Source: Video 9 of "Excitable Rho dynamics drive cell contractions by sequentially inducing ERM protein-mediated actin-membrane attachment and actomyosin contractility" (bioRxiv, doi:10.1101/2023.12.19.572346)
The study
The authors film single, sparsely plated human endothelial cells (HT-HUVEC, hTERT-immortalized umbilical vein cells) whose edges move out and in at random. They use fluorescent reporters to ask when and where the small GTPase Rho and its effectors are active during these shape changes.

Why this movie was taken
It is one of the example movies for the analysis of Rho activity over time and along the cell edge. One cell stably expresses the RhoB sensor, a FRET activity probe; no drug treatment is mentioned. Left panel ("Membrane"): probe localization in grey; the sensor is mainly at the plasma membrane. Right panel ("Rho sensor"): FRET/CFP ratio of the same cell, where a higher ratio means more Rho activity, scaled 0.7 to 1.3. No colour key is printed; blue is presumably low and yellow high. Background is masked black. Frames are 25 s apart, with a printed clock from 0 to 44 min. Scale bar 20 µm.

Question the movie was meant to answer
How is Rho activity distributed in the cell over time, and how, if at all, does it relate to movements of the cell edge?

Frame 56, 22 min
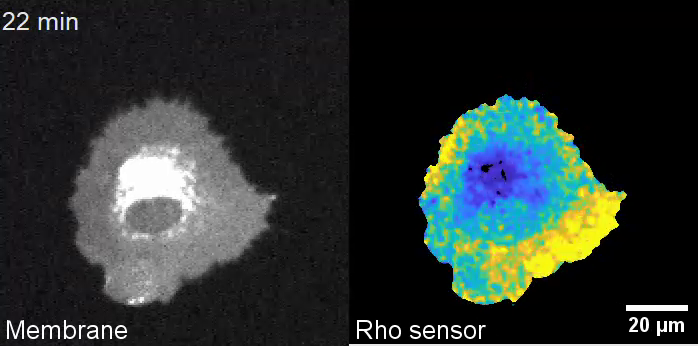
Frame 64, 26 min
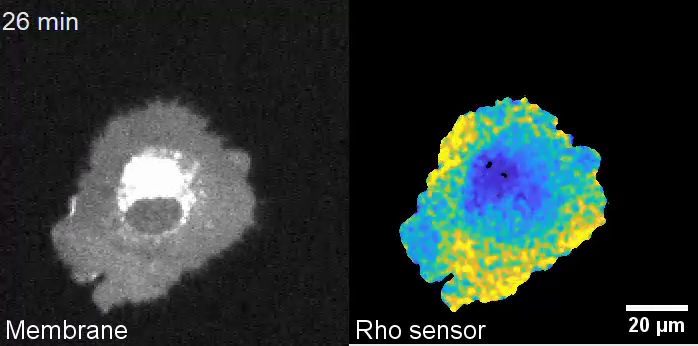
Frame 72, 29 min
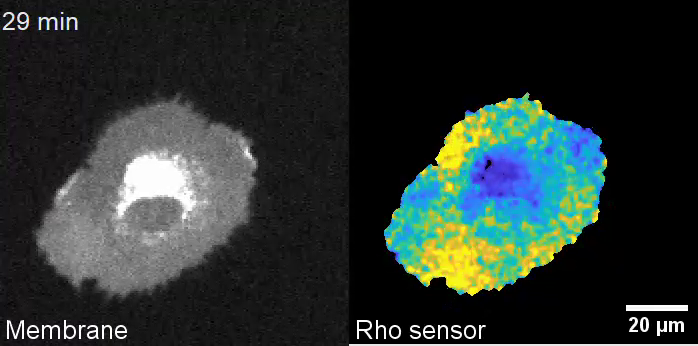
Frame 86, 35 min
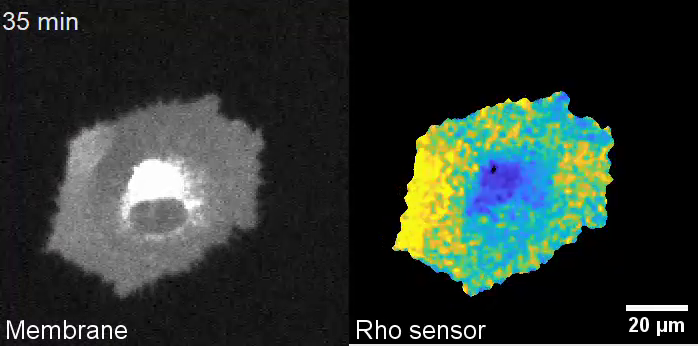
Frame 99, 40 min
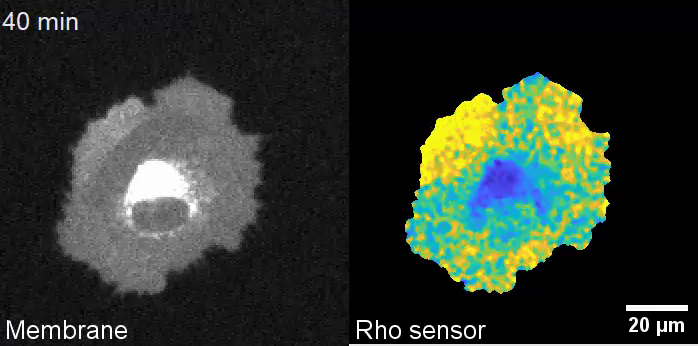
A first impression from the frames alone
Two opposite protrusion-then-Rho sequences may start beside one Rho ignition site and both stop where they meet. Seen: after the strongest Rho domain forms at about 18-22 min, one protrusion zone starts next to it at the bottom. About 4 min later a second starts on its other shoulder, on the upper side (frames 58-67). They travel round the margin in opposite directions, each followed by Rho, and stop at the top notch at about 41-43 min. The notes treat them as separate events. Inference: one ignition may have launched a delayed, unequal pair, as in a ring-shaped excitable medium, with a refractory zone explaining why they do not pass. The second sequence is slower and its Rho is patchier. Contraction handing tension or membrane to its two neighbours would predict the same origin. This is one cell with only about 3 min after the meeting.

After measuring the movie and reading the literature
Two opposite edge waves meet in one cell
In one endothelial cell, two zones of edge outgrowth travelled round the rim in opposite directions and ended where they met, but only one of the two began after the strong Rho patch that was supposed to have launched both.

What caused these waves, and why they stopped, is untested: this is one cell, one meeting and about two minutes of film afterwards.

What is seen is clear. Two zones of edge outgrowth travel round the rim of a compact endothelial cell in opposite directions. One goes from the bottom up the left side at about 8 degrees per minute, the other up the right side at about 4. They form a V in two coordinate systems. They meet beside the top lobe at about 41 minutes, and outgrowth there has ceased by 42.5.

The proposed common launch is not supported: only one of the two fronts follows the Rho patch. Rho rises in the lower right flank at 19-20 minutes, and that flank then retracts. The first front's sector was already protruding at 15.4 minutes, beside a flank that had been growing since about 9. The second front starts at 22.9 minutes, at the flank's upper shoulder. Some measurements speak the other way. The first front's sector had briefly retracted at 14 minutes, and in a cruder arc-length test both strips beside the retraction were still before it and grew after it; that test did not beat its null. Rho at the second front's start had also risen slightly before the flank.

Rho follows the first front as a band, mostly within four to seven minutes and more closely near the top. Behind the second front the edge stays low in Rho for longer, nine to eleven minutes at first, before Rho closes in. That late rise overlaps a whole-cell increase, and once the whole-cell mean is subtracted no orderly Rho front remains along most of that arc. Rho then joins across the notch. A refractory stop cannot be told from simply running out of unextended edge.

The whole pattern appears in none of five other movies. Video 4 has lobes on both sides of its largest retraction, but flanking protrusion exceeded shifted controls in none of six movies.

The source paper plots both bands in Fig. 3j and again in Supplementary Fig. 2a, but describes one Rho/retraction wave; the published version does the same. Lateral waves, and bulges moving in different directions along an edge, are known. What is left is the undescribed converging pair with different start times in one Rho-imaged cell: a modest lead, to be counted in many compact cells and tested by activating Rho at one edge.

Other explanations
1. One Rho ignition launches both fronts in an excitable ring. For: shared flank, no crossing, flanks still before and protruding after the main retraction. Against: only 1 of 2 fronts starts after the Rho rise; starts about 45 um apart; Rho at front 2's start passed 1.10 before the flank did (17.9 against 19.2 min). Probability 0.12.

2. Contraction triggered front 2 only, through tension, membrane or adhesion. For: onset about 3 min after the flank's Rho rise; lobes beside the retracted tail in Video 4. Against: 0 of 6 movies beat the null for flanking protrusion (p = 0.41, 0.08, 0.73, 0.50, 0.10, 0.23 for Videos 9, 8, 4, 5, 6, 10; observed mean above null in 4 of 6; no pooled test was run). A cruder test gave an excess in Video 8 only (0.50 against 0.14). Probability 0.2.

3. Refractory stop or space-filling stop. Both predict no crossing; not separable with 1 meeting and about 2 min of film. Undecided, and it cuts across the readings above.

4. Artefact of centre, drift or segmentation. Against: two coordinate systems and the authors' maps show the same bands. Below 0.03 for the edge fronts. For Rho behind front 2, the global ratio rise remains a serious rival.

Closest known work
Nearest opened:
- PMC11378911 (opened): published version of this study, same figure, one wave described in the passages retrieved.
- PMC3914813 (opened): reviews lateral waves round the circumference of spreading cells and bulges "splitting and traveling along the leading edge of a lamellipodium laterally in different directions", identified with excitable dynamics. Same: oppositely moving edge protrusions. Differs: no Rho imaging. The primary papers it cites were not opened.

Left as new: a description of the converging pair in one Rho-imaged cell, with different start times and a longer early Rho lag behind one front.

Others:
- PMC2581916 (opened): lateral contraction domains, some round the whole cell, much faster (0.38 um/s); no Rho or collision in passages read.
- PMC7380942 (opened): RhoA/Rac1 waves along the cell axis; no colliding edge fronts in passages read.
- PMC8942371 (opened): Rac1/RhoA in protrusion-retraction; no lateral pair in passages read.
- PMC13279283 (opened): Rho contractility promotes distant Rac activation, at the opposite pole rather than the shoulder.
- PMC10724141 (abstract only): Rac in protrusion, then Rho in retraction.
- PMC3542403: not in the open collection.

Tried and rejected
Tests needed and not possible here: trigger (local Rho activation), mechanism (ROCK/myosin block in the same event), stopping rule (longer film, more meetings), frequency (more compact cells).

Run:
- Common start: 1 of 2 fronts follows the Rho rise, so joint launch is not supported.
- Rho-front speed in front 2: about 8.8 deg/min by half-rise, but it failed whole-cell-mean subtraction. My earlier wording, that Rho advances at twice the protrusion speed, is withdrawn as a firm claim.
- Lag difference: shrinking lag is shared by both fronts; only the longer early lag is particular to front 2.
- Two-flank rule: excess in Video 8 only in the first test, 0 of 6 at p < 0.05 in the second. No pooled test was run; an earlier mention of one was wrong.
- Stop of Rho at the notch with a gap: rejected, it merges.
- Spliced or repeated frames: none seen in frame differences.
- Colour decoding is approximate (mean residual 11.5 colour units).

